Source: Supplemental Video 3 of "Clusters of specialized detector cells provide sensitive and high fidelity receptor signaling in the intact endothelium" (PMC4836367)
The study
The authors image calcium in about 200 endothelial cells at once from inside intact, pressurized carotid arteries of male Sprague-Dawley rats, using a side-viewing gradient index (GRIN) microendoscope, and study how the endothelium responds to acetylcholine (ACh).

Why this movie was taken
The same artery, held at 60 mmHg, was given 100 µM ACh (added to the bath, outside the vessel) on separate occasions. The endothelium is loaded with the calcium indicator Oregon Green BAPTA-1. In the matching figure, green is instantaneous calcium activity (active wave fronts) and grey is a standard deviation image indicating total activity. Single panel; the printed T (0 min in the first frame, 60 min in the last) labels the application. Images were acquired at 5 Hz. The seconds clock seems to restart with each application; 57 frames would fit three runs of 0.0 to 3.6 s, but this is inferred. Scale bar 100 µm in the matching figure.

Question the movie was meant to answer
Where and when does calcium activity appear across the endothelium during each ACh application, and how do the applications compare?

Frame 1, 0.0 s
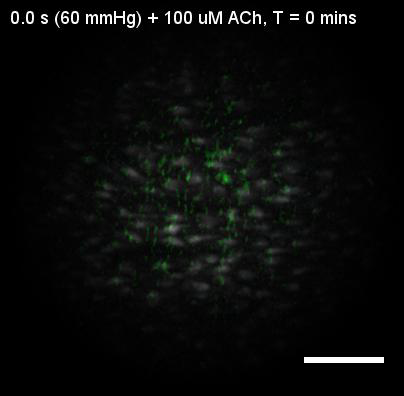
The endothelium is the single layer of cells lining the carotid artery, and here it is viewed from inside while 60 mmHg stretches the wall as blood pressure would. The elongated grey profiles, mostly sharing one orientation, are individual cells or their thick, dye-rich central parts; arterial endothelium normally lines up with flow, so this axis is probably the vessel's length.

In other work, ACh binds muscarinic receptors, mainly M3, and Gq and phospholipase C generate IP3, which opens IP3 receptors on the endoplasmic reticulum. The calcium released drives nitric oxide production and other signals that relax the underlying smooth muscle. Here ACh comes from outside, so it must diffuse through the wall first. Repeating the dose tests whether the same cells start the response each time, as expected if sensitivity is a stable property of particular cells, or whether initiation is random.

At the start of the first run, the endothelium is largely quiet. One compact, roughly cell-sized site near the centre has the strongest active-calcium signal, perhaps an early responder or spontaneous activity. The other weak specks and streaks cross cell outlines and could be noise or wall movement. No coordinated wave is visible, and the dim periphery cannot be called silent because illumination and focus probably fall off there.

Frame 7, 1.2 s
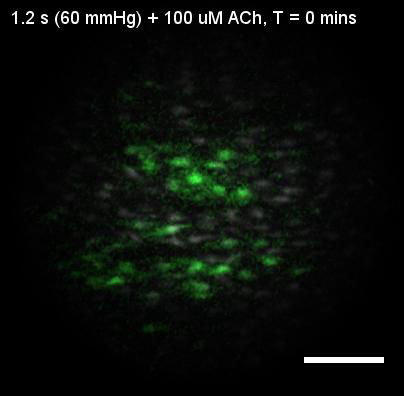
The endothelium has begun its response to ACh, and it starts in scattered cells rather than as one advancing front. The first to show a sustained rise is a cell on one side of the imaged patch, faint at 0 s and clear by 0.2 s. A second, about 60 µm along the same band, follows at 0.4 s, a separate central cluster from about 0.6 s, then more of the band by 0.8 to 1.0 s. Many cells between these groups are still quiet, so the groups probably activate independently, the most sensitive cells releasing stored calcium first as ACh and IP3 build up. Uneven ACh arrival through the wall could also stagger them.

Three band cells, about 45 to 135 µm from the first, rise together at 0.8 to 1.0 s. In mesenteric artery endothelium a cell-to-cell wave travels at about 70 µm/s, apparently without needing gap junctions [PMC12243451]; a relay from the first cell at that speed would reach these three more than 1 s apart, so they probably started separately. Relay between touching cells remains possible. The first cell has already dimmed, which fits a signal marking rising calcium, as in this group's similar movies [PMC4704526], not necessarily recovery.

The central site noted at 0 s faded by 0.4 s, so it was probably not an initiator.

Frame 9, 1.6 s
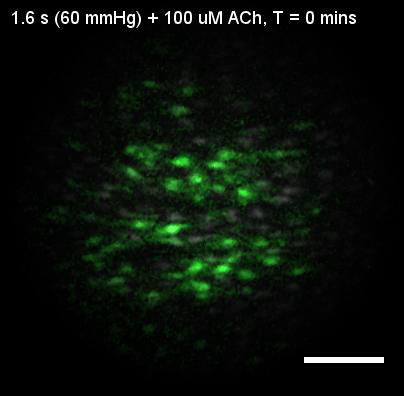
The endothelium is recruiting more cells while those already responding move through different stages. A small outlying group about 60 µm from the central cluster brightens through 1.4 to 1.6 s. A cell beside the cluster and a row extending from its far side also switch on, and the pair between the two main groups grows stronger. Quiet cells still lie among active ones, so no single front crosses the sheet. The gaps favour separate activation by ACh, although cells recruited beside active ones could also be getting help from their neighbours through gap junctions.

Some cells at one end of the first band fade as others rise, as expected if each cell has its own onset time.

Within several cells, the signal shifts from a diffuse patch or streak to a compact, brighter core. Calcium release may be travelling from the thin cell margins into the thicker central region around the nucleus, but overlapping cells and the coarse resolution leave this uncertain.

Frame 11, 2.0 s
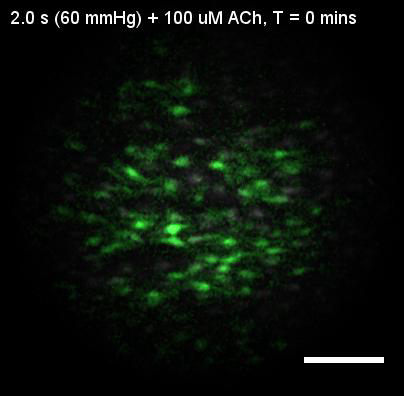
The endothelium reaches the height of its first response at 1.8 to 2.0 s: fewer cells are now starting, and the earliest ones are dropping out. In the central cluster, a cell that led from about 0.6 s falls to under half its peak by 1.8 s and is almost inactive by 2.0 s. A second dims as neighbours about 25 to 45 µm away stay strong or brighten. In the central and first-band groups, cells likewise fade while quiet neighbours come on, including one directly beside the brightest cell, which itself stays active throughout.

The leading cell took about 0.6 s to lose its signal. Because the signal marks rising calcium, this is more likely the end of its steep rise, with calcium still high, than removal by pumps.

Recruitment next to active cells leaves room for help from neighbours, but isolated cells also strengthen, including those in the outlying group, which favours separate ACh thresholds. One streak condenses into a compact core, modestly supporting release that moves from margin to nucleus.

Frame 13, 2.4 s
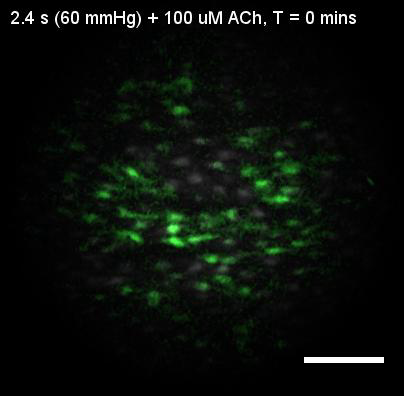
The endothelium is now moving its peak activity from cell to cell, and one patch about 90 µm across has largely finished its steep calcium rise while cells around it are still rising. At least four cells in that patch fade through 2.2 s and are nearly or wholly grey by 2.4 s; the dimming spans about two frames. Their calcium is probably still high but no longer climbing.

Around the patch, cells strengthen on several sides. Beside the brightest cell, neighbours on both flanks brighten, and an elongated cell end-on to one of them goes from mostly grey to strongly active. This lag between touching cells fits gap-junction help or slightly different ACh thresholds. The quiet patch ringed by activity could suggest an outward-moving front, but cells further out are also dropping out, so a mosaic of individual timings fits better.

Several streaks tighten into bright cores, and the brightest cell itself shrinks to a compact core, further modest support for release running from thin margins toward the nucleus.

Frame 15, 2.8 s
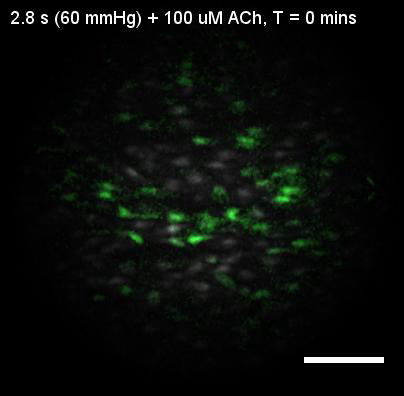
The endothelium is well past its peak of recruitment: only about half as many cells are rising as at 2.0 s, and endings have outnumbered starts since 2.2 s. The brightest cell, active since about 1.2 s, pales by 2.6 s and is nearly inactive at 2.8 s. One flanking neighbour fades after it, the other stays active, and the elongated cell end-on to the fading flank tightens into a bright core. Touching cells therefore keep separate clocks. Many cells farther out also dim, probably with calcium still raised.

Inside the quiet patch, one cell lights faintly at 2.6 s and clearly at 2.8 s while most cells around it stay inactive. It is not a late starter: the same cell fired at about 0.6 to 1.6 s and fell silent by 2.2 s, so this is probably a second release, its IP3 receptors having recovered enough to reopen. In other young rat carotids over 90% of cells oscillate after ACh, at about 0.24 Hz [PMC5345132]. Its signal forms a rim around a dimmer centre, as if release begins at the margins and has yet to reach the nuclear region.

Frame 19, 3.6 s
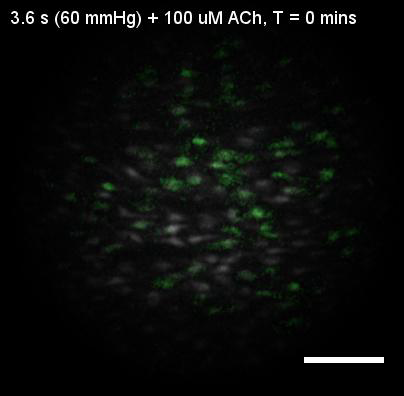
The endothelium is ending its first round of calcium release while its earliest responders begin a second. Overall activity keeps falling and most of the brightest cells at 2.8 s are weak or inactive by 3.6 s. Inside the quiet patch, one cell strengthens from 3.0 s, a neighbour about 30 µm away from 3.2 s, and several more by 3.4 to 3.6 s. These are the same cells that fired first between about 0.8 and 2.0 s and then fell silent, so IP3 receptors are probably reopening about 2 s after the first rise. Most reach only a third to a half of their first signal.

The order within the patch looks wave-like, but it broadly follows the order of the first releases, so each cell may simply be repeating its own cycle. At 30 µm in 0.2 s it is also about twice the 70 µm/s measured for cell-to-cell waves in mesenteric endothelium [PMC12243451], though local relay is not excluded.

The rimmed cell fills to a compact signal at 3.0 s and then fades, supporting release from margin to nucleus. Another goes the other way, from compact to crescent by 3.2 s, so that route is not universal.

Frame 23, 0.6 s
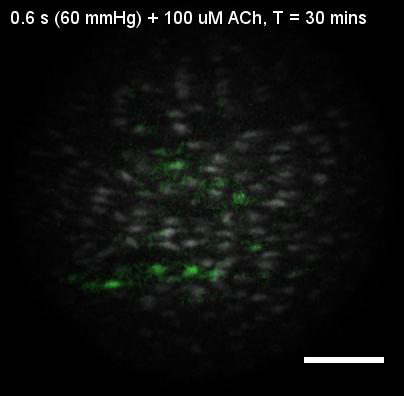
The endothelium has reset and is now starting its second response, 30 minutes later. The activity at the end of the first run is gone, so calcium has probably been pumped out and the endoplasmic reticulum refilled, leaving cells able to release again at the same ACh dose. The wall has shifted by about 8 µm, but the cells' pattern matches closely across the patch, so these are the same cells.

Initiation is again patchy and uses the same territory: the band toward one side, then the separate central group. Within the band, however, the leader changes. The cell that started the first run is now weaker at 0.2 s than two cells about 100 µm apart that lie either side of it, one already faintly active at 0 s, and it catches up by 0.4 s. Sensitivity therefore looks stable for the region, less so for one pacemaker-like cell. Widely spaced starts argue against spread from one starter and favour individual ACh thresholds; the end neighbour, stronger by 0.6 s, could still have help from the cell beside it.

One central cell keeps a rim-like signal from 0.2 to 0.6 s, perhaps release confined to its margins so far. Most cells remain quiet.

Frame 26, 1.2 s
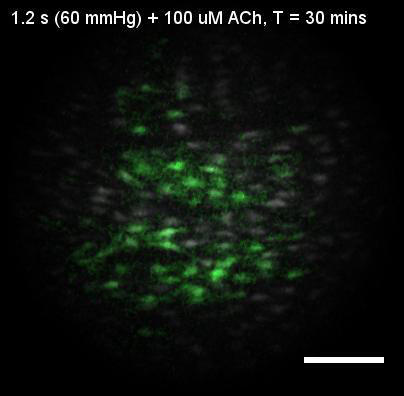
The endothelium is recruiting cells rapidly in its second response, and the first responders are already handing over to later ones. Three early band cells stay strong to 0.8 or 1.0 s but are dimmer by 1.2 s, probably as their steep calcium rise ends. The end neighbour, about 30 µm away, becomes the brightest cell, and cells on two sides of the band also switch on. That outward order leaves room for help from touching cells, but the central group strengthens in parallel and an outlying group turns on separately. Quiet cells still separate the groups, favouring individual ACh thresholds.

A pair between the two main groups starts at 0.8 s and is strong by 1.2 s. The same two cells joined the first run after the band's leaders, about 0.1 to 0.2 s later on the clock, so later recruitment repeats in the same cells as well as initiation.

The rimmed central cell fills to a compact core by 1.0 s, again consistent with release running from margin to nucleus.

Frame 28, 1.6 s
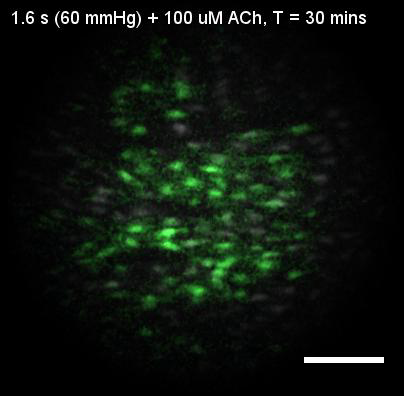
The endothelium's second response is spreading into cells beyond the central group, while the earliest band cells finish their steep calcium rise. At least three neighbouring band cells weaken at 1.4 s and are mostly grey by 1.6 s, leaving a largely inactive patch about 100 µm across, probably with calcium still raised. Early fading within the band also occurred in the first run, a modest sign that timing repeats.

The brightest band cell pales while its touching neighbour stays strong, and a grey cell beside them switches on. On the far side of the central group, one cell dims as others about 30 to 50 µm away come on. Such handovers could involve gap junctions, but distant outlying cells strengthen over the same 0.4 s, which favours separate ACh thresholds.

Faint activity is also appearing in the gap between the two main groups. In the central group, diffuse signal gives way to compact cores, consistent with release moving from margins toward the nucleus, although overlapping cells could mimic this.

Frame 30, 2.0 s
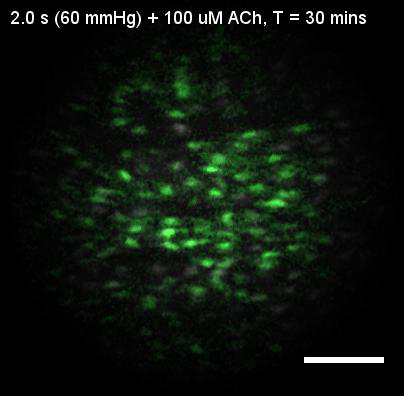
The endothelium is at the height of its second response, with recruitment about to be overtaken by drop-out, as at the same clock time in the first run. A second patch, about 60 µm across, is now ending its steep calcium rise: at least two bright cells weaken at 1.8 s, one nearly inactive and the other pale by 2.0 s, while a more diffuse neighbour fades too. Cells on one side of the patch strengthen meanwhile, which could look like a passing front, but cells still active beside it and quiet cells switching on elsewhere again favour individual timing.

Around one persistently bright cell, one flanking neighbour strengthens and the other dims slightly, while an elongated cell end-on to the dimmer one goes from mostly quiet to strongly active, about 30 µm away. These are the same cells that made this arrangement by 2.4 s in the first run, so their order is repeatable, whether from their own ACh thresholds or stable partnerships with neighbours. The elongated cell rises about 0.4 s sooner than before, the bright cell only about 0.1 s, so the sequence is tightening rather than just shifting.

The bright cell's streak tightens into a compact core, modestly fitting release from margin to nucleus.

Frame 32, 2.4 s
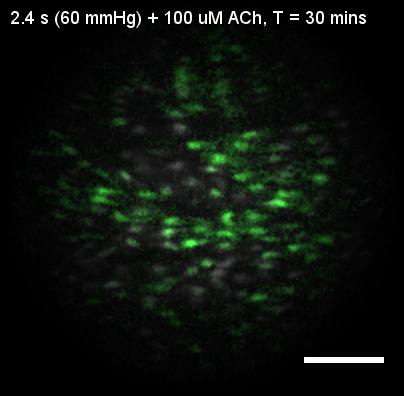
The endothelium is ending the steep calcium rise in its earlier responders while later cells take over, in the same order as the first run. The persistently bright cell pales by 2.4 s along with one flanking neighbour, the other flank stays active, and the elongated cell end-on to the fading flank tightens into the brightest core. The same cells ran this sequence at about 2.6 to 2.8 s in the first run. The lead is not a constant offset: cells that started early then start at almost the same clock time now, while the latest third start about 0.5 s sooner. An earlier ACh arrival or a different clock zero would shift all cells equally, so the tissue is probably being driven more evenly or has become more responsive.

The band's inactive patch widens, and at least three cells in the second patch fall silent, probably with calcium still raised. Meanwhile quiet cells on opposite sides of the imaged area, some 250 µm apart, switch on together, which one travelling front would not easily explain. Within the second patch, a quiet cell also becomes faintly active as its neighbours fade, again favouring individual ACh thresholds, though help from touching cells remains possible.

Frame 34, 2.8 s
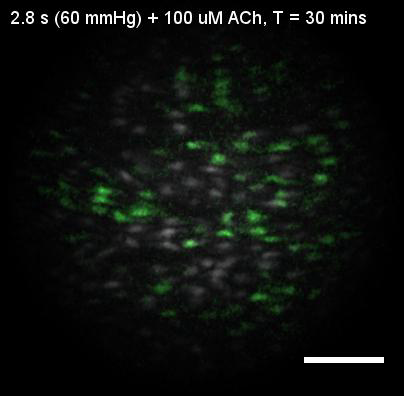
The endothelium is well past its recruitment peak in the second response: about half as many cells are rising as at 2.0 s, and far more are ending their steep calcium rise than starting one. The persistently bright cell and its remaining active flank fall silent by 2.8 s, while the elongated end-on cell is still active but paling. Compared with the same cells in the first run, the bright cell ends its rise nearly 0.2 s earlier and the elongated cell about 0.4 s earlier, again a tightened sequence rather than a fixed lead.

Late responders still appear. Two mostly quiet cells about 40 µm apart become clear from 2.6 to 2.8 s, while another about 200 µm away brightens strongly beside an already active neighbour. That neighbour could help, but the wide spacing favours individual ACh thresholds. Active cells now partly ring the quiet patches, which might suggest outward spread, yet persistently active cells at their edges fit a mosaic better.

Two diffuse signals condense into compact cores, again modestly consistent with release moving from margin to nucleus.

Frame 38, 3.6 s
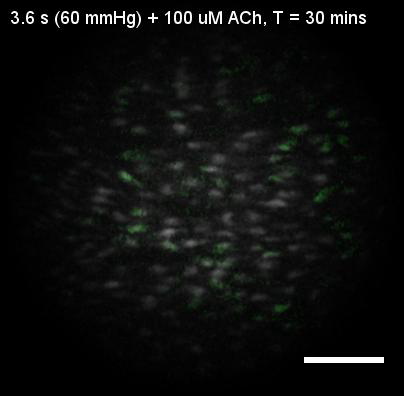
The endothelium is finishing its main round of calcium release in the second response, while only weak activity returns to patches that had gone quiet. Most cells bright at 2.8 s dim in turn and are inactive by 3.6 s, their calcium probably still raised.

Inside the central quiet patch, one cell becomes active by about 3.2 s, a neighbour roughly 25 µm away follows by 3.4 s, and others on the far side by 3.6 s. The clearest of these fired earlier, peaking at about 1.4 to 1.8 s, so their IP3 receptors are probably reopening for a second release. The first run re-entered its quiet patch with similar timing, but more strongly and in more cells: of the cells that peaked early, roughly three in five clearly fired again then and about one in five now.

The order looks wave-like, but at over 100 µm/s it outruns the 70 µm/s of cell-to-cell waves in mesenteric endothelium [PMC12243451], so each cell's own cycle remains likelier. Elsewhere, a large bright cell peaks at about 3.0 s, weakens at 3.4 s and then fades as a neighbour about 20 µm away strengthens; that neighbour too had already fired, near 1.6 s, so it is probably re-releasing on its own cycle.

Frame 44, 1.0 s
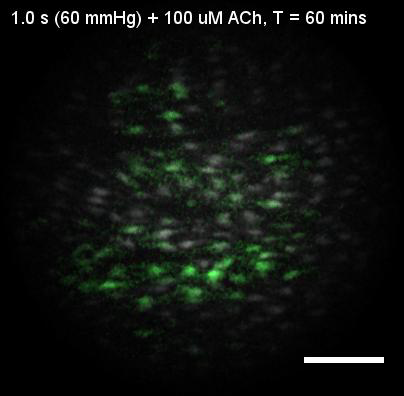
The endothelium has reset again over 30 minutes and is mounting a third response to ACh. It is quiet at 0 s, so the stores had probably refilled, with no sign of lost responsiveness after two doses.

Initiation is patchy as before and in the same band. By 0.4 s two band cells about 135 µm apart are faintly active, plus a weaker one beyond; several cells between them join by 0.6 s, and by 1.0 s the band is nearly continuous. The earliest band cells start about 0.4 s later than in the second run, but the others do not. Five cells spread over nearly 200 µm, which took almost 1 s to come on one after another in each earlier run, now reach half their signal together at 0.7 to 0.8 s. That is far too close for relay along the band and points to a stimulus that crosses many thresholds at once, either steeper ACh arrival or raised responsiveness. A separate outlying group over 200 µm away starts by 0.6 s, before much of the central area strengthens, again favouring individual thresholds.

Centrally, weak diffuse activity at 0.8 to 1.0 s lies partly between the compact profiles, and one cell beside the band shows a rim, both consistent with release beginning in thin margins. Most early responders are still rising.

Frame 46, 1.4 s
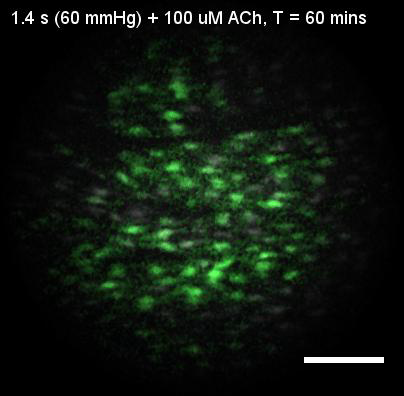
The endothelium is recruiting cells across nearly the whole imaged patch in its third response, with new steep calcium rises far outnumbering those that are ending. The central group goes from weak and diffuse at 1.0 s to many strong cells by 1.4 s, with formerly quiet profiles joining on several sides. Cells almost 200 µm apart rise over the same 0.4 s, too broadly for one travelling front and more consistent with IP3 crossing many individual thresholds. In the outlying group, a cell about 15 µm from an active one switches on, having stayed silent through both earlier clips, so responsiveness has widened here. A few cells remain inactive among active neighbours.

Most band cells stay active, though some toward one end begin to dim. In the second run early band cells were already fading by 1.2 s, so these leaders peak later. The sheet as a whole is not behind, however: about two-thirds of its responding cells are rising at 1.4 s, against under 60% at the same clock time before. Later ACh arrival or a different clock zero alone would not do that.

Several central signals tighten into cores, fitting release from margin to nucleus, but the rimmed cell beside the band loses its clear rim without gaining a bright core.

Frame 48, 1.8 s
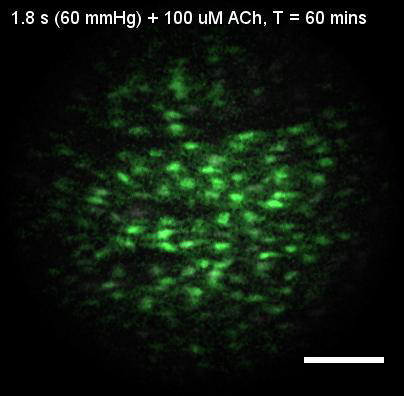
The endothelium is at the peak of its third response, at the same clock time as before, and is shifting activity from the band into the central group and cells beyond it. At least five band cells pale at 1.6 s and are clearly weaker by 1.8 s, probably with calcium still raised. The second run lost its early band cells over 1.4 to 1.6 s, so these leaders lag, yet the peak does not. Across the same cells, late responders now start sooner than at 30 minutes while the first starters begin later, so onsets are compressed rather than delayed as a whole.

A quiet cell about 20 µm from the band's fading brightest cell switches on, and another lights beside an active central pair. Help from neighbours could act there, but quiet cells nearly 200 µm apart also become active over the same 0.4 s, favouring individual ACh thresholds. One central cell lags well behind active neighbours, only about half-way up, so activity nearby does not guarantee prompt recruitment. In the outlying group, one cell dims as its neighbour about 18 µm away strengthens, so close cells keep separate timing.

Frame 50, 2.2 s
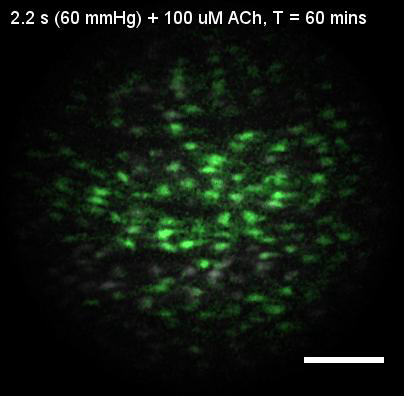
The endothelium's third response has passed its peak and is handing activity over in the same order as the second. Around the persistently bright cell, one flanking neighbour pales while the elongated cell end-on to it, about 25 µm away, tightens into one of the brightest cores by 2.2 s. These are the same cells as in both earlier runs, so their order is a stable property, whether set by ACh sensitivity or fixed partnerships with neighbours. The bright cell came on about 0.2 s later than at 30 minutes but the elongated cell at the same clock time, so the interval between them has shortened.

The band is now mostly inactive, probably with calcium still raised, yet the late cell beside its former brightest member stays active alone. A second central patch of at least four cells also pales.

The lagging central cell among active neighbours, climbing since about 1.6 s, is bright by 2.2 s: delayed recruitment, with help from neighbours possible. Cells over 200 µm apart strengthen over the same 0.4 s, again favouring individual timing over one front.

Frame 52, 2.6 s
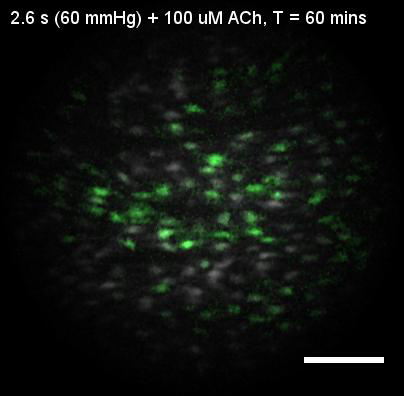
The endothelium is winding down its third response fast: fewer than half as many cells are rising as at 2.0 s, and almost none are starting. The central patch that was paling falls mostly silent, and the late cell beside the exhausted band fades, their calcium probably still raised. Weak diffuse activity between the compact profiles falls away ahead of the cores, as expected if thin cell margins finish before the thicker nuclear regions.

The persistently bright cell pales and its flanking neighbour goes quiet, while the elongated end-on cell becomes the brightest core. The bright cell is holding on about 0.2 to 0.3 s longer than at 30 minutes, but the elongated cell is keeping the same clock time, so order is kept while cell-to-cell delays shrink.

Two late responders about 220 µm apart strengthen together, favouring individual ACh thresholds over one front. Elsewhere, an elongated cell brightens as neighbours about 30 µm away fade, where help from neighbours remains possible.

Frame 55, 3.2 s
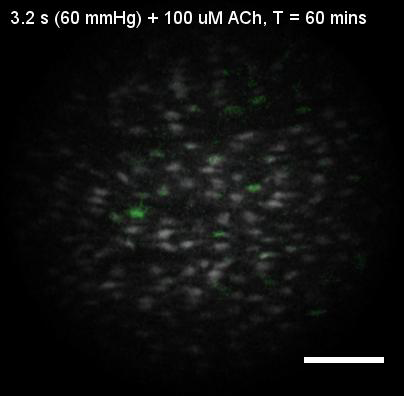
The endothelium is ending its main round of calcium release in the third response: dozens of cells fade over 2.8 to 3.0 s and nearly all are inactive by 3.2 s. Because this signal marks rising calcium, the cells have probably reached a plateau rather than returned to rest. IP3 receptors may be closing as calcium inhibits them and stores run down. The elongated end-on cell pales from 2.8 s and falls silent by 3.2 s, within about 0.1 s of its timing in the second run, while much of the sheet finishes sooner than it did then.

Three cells roughly 70 to 150 µm apart stay active among quiet neighbours, favouring individual timing. The largest condenses from a diffuse patch to a core by 3.0 s, consistent with release moving from margin to nucleus. Yet another cell's core pales to a faint rim by 3.2 s, so the 2.6 s suggestion that margins finish first is not general.

A few weak signals strengthen, mostly toward the periphery, but no clear re-entry into the quiet patches has begun.

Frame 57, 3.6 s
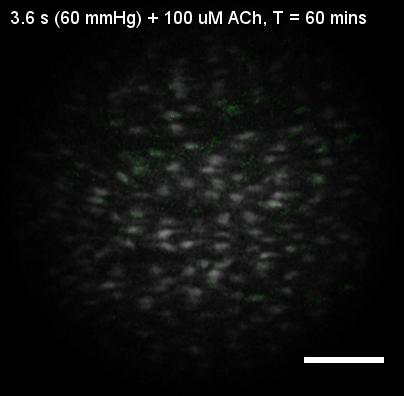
The endothelium has all but finished the main calcium release of its third response, and only weak, scattered activity follows. The three cells still active at 3.2 s pale at 3.4 s; by 3.6 s two are inactive and the largest is faint, their calcium probably still raised.

Meanwhile, a diffuse signal near one edge of the main cell group strengthens from 3.4 s and an adjacent elongated cell joins faintly by 3.6 s. Both had fired earlier in this run, so these are probably small second releases. Cells more than 200 µm away become active over the same interval, favouring individual timing; the faintest speckle could be noise. The central quiet patches stay mostly inactive. Re-release therefore weakens from run to run: among cells that peaked early, about three in five clearly fired again by 3.6 s at 0 min, one in five at 30 min and almost none now. Cells whose cycle has lengthened could still fire after the clip ends.

Across the runs, the same cells start early and the same cells start late, well beyond what neighbours share, so timing is a stable property of individual cells or of their local ACh supply. The spread of start times has roughly halved since the first run. The clip ends before recovery.

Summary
The endothelium lining the artery responds to each ACh dose as a mosaic of cells with their own onset times. In this preparation in other work, the rise comes from IP3-sensitive stores: it survives calcium-free bath and is blocked by emptying or blocking those stores [PMC4704526]. Each run begins nearly quiet, starts in a band and a separate central group, and peaks at about 1.8 to 2.0 s. At T = 0 min, scattered cells start from about 0.2 s, and early responders fire a second time from 2.6 to 3.6 s. At 30 min, the band and central group start by 0.2 to 0.6 s and most main responders are inactive by 3.6 s. At 60 min, the band starts by about 0.4 s, most of the patch is active by 1.4 s, and nearly all cells are inactive by 3.2 s. Inactive cells have probably stopped climbing in calcium rather than recovered. The stores probably refill during each interval, because large responses recur.

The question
The movie largely answers this. Activity starts at separate sites in every run and spreads by filling in and handing over; position along any one direction explains only about 4 to 12% of onset timing. With the runs aligned, the same cells can be followed: the order of 90 cells is strongly conserved (rank correlation 0.84 between runs one and two, 0.77 between two and three, 0.64 between one and three; about 0.2 to 0.3 for adjacent cells). There are exceptions: the leading band cell changes, one early central cell becomes late, and one outlying cell joins only at 60 min. Related work likewise found more sensitive starter regions and a repeatable path, but read the spread as waves expanding from them [PMC4704526]; cell-to-cell waves of about 70 µm/s that do not need gap junctions [PMC12243451] could aid local recruitment here. Calcium amplitude is not shown, and this movie cannot separate ACh arrival from cell sensitivity. In the study's dose series, cells that respond to 3 to 10 µM are also the first at 100 µM, which favours sensitivity without excluding arrival.

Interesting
1. The response tightens with repetition: the middle half of onsets spans 0.85, 0.60 and then 0.44 s, as late cells move earlier while the first starters do not. Raising the dose narrows the spread similarly in the dose series, so prior ACh may have primed release, or delivery became steeper. High confidence in the pattern for this artery, low in the cause. Compare onset distributions across arteries, with varied intervals and a tracer for ACh arrival.

2. Cell cores tend to rise about 0.05 to 0.1 s after their surroundings (central cell, 0.2 to 1.0 s at 30 min), perhaps release travelling from margins toward the nucleus. Low to moderate confidence, because the lag is under one frame, overlap could mimic it and one cell did the reverse. Test with fast confocal imaging and a nuclear marker.

3. Second releases about 2 s after the first fade across runs (about 18 of 29, 9 of 47 and 2 of 51 early cells by 3.6 s). High confidence that cells re-fire in run one, moderate in the decline, since longer cycles would fall outside the clip. Longer recordings would show whether oscillation is lost or slowed; IP3 receptor block should abolish it.

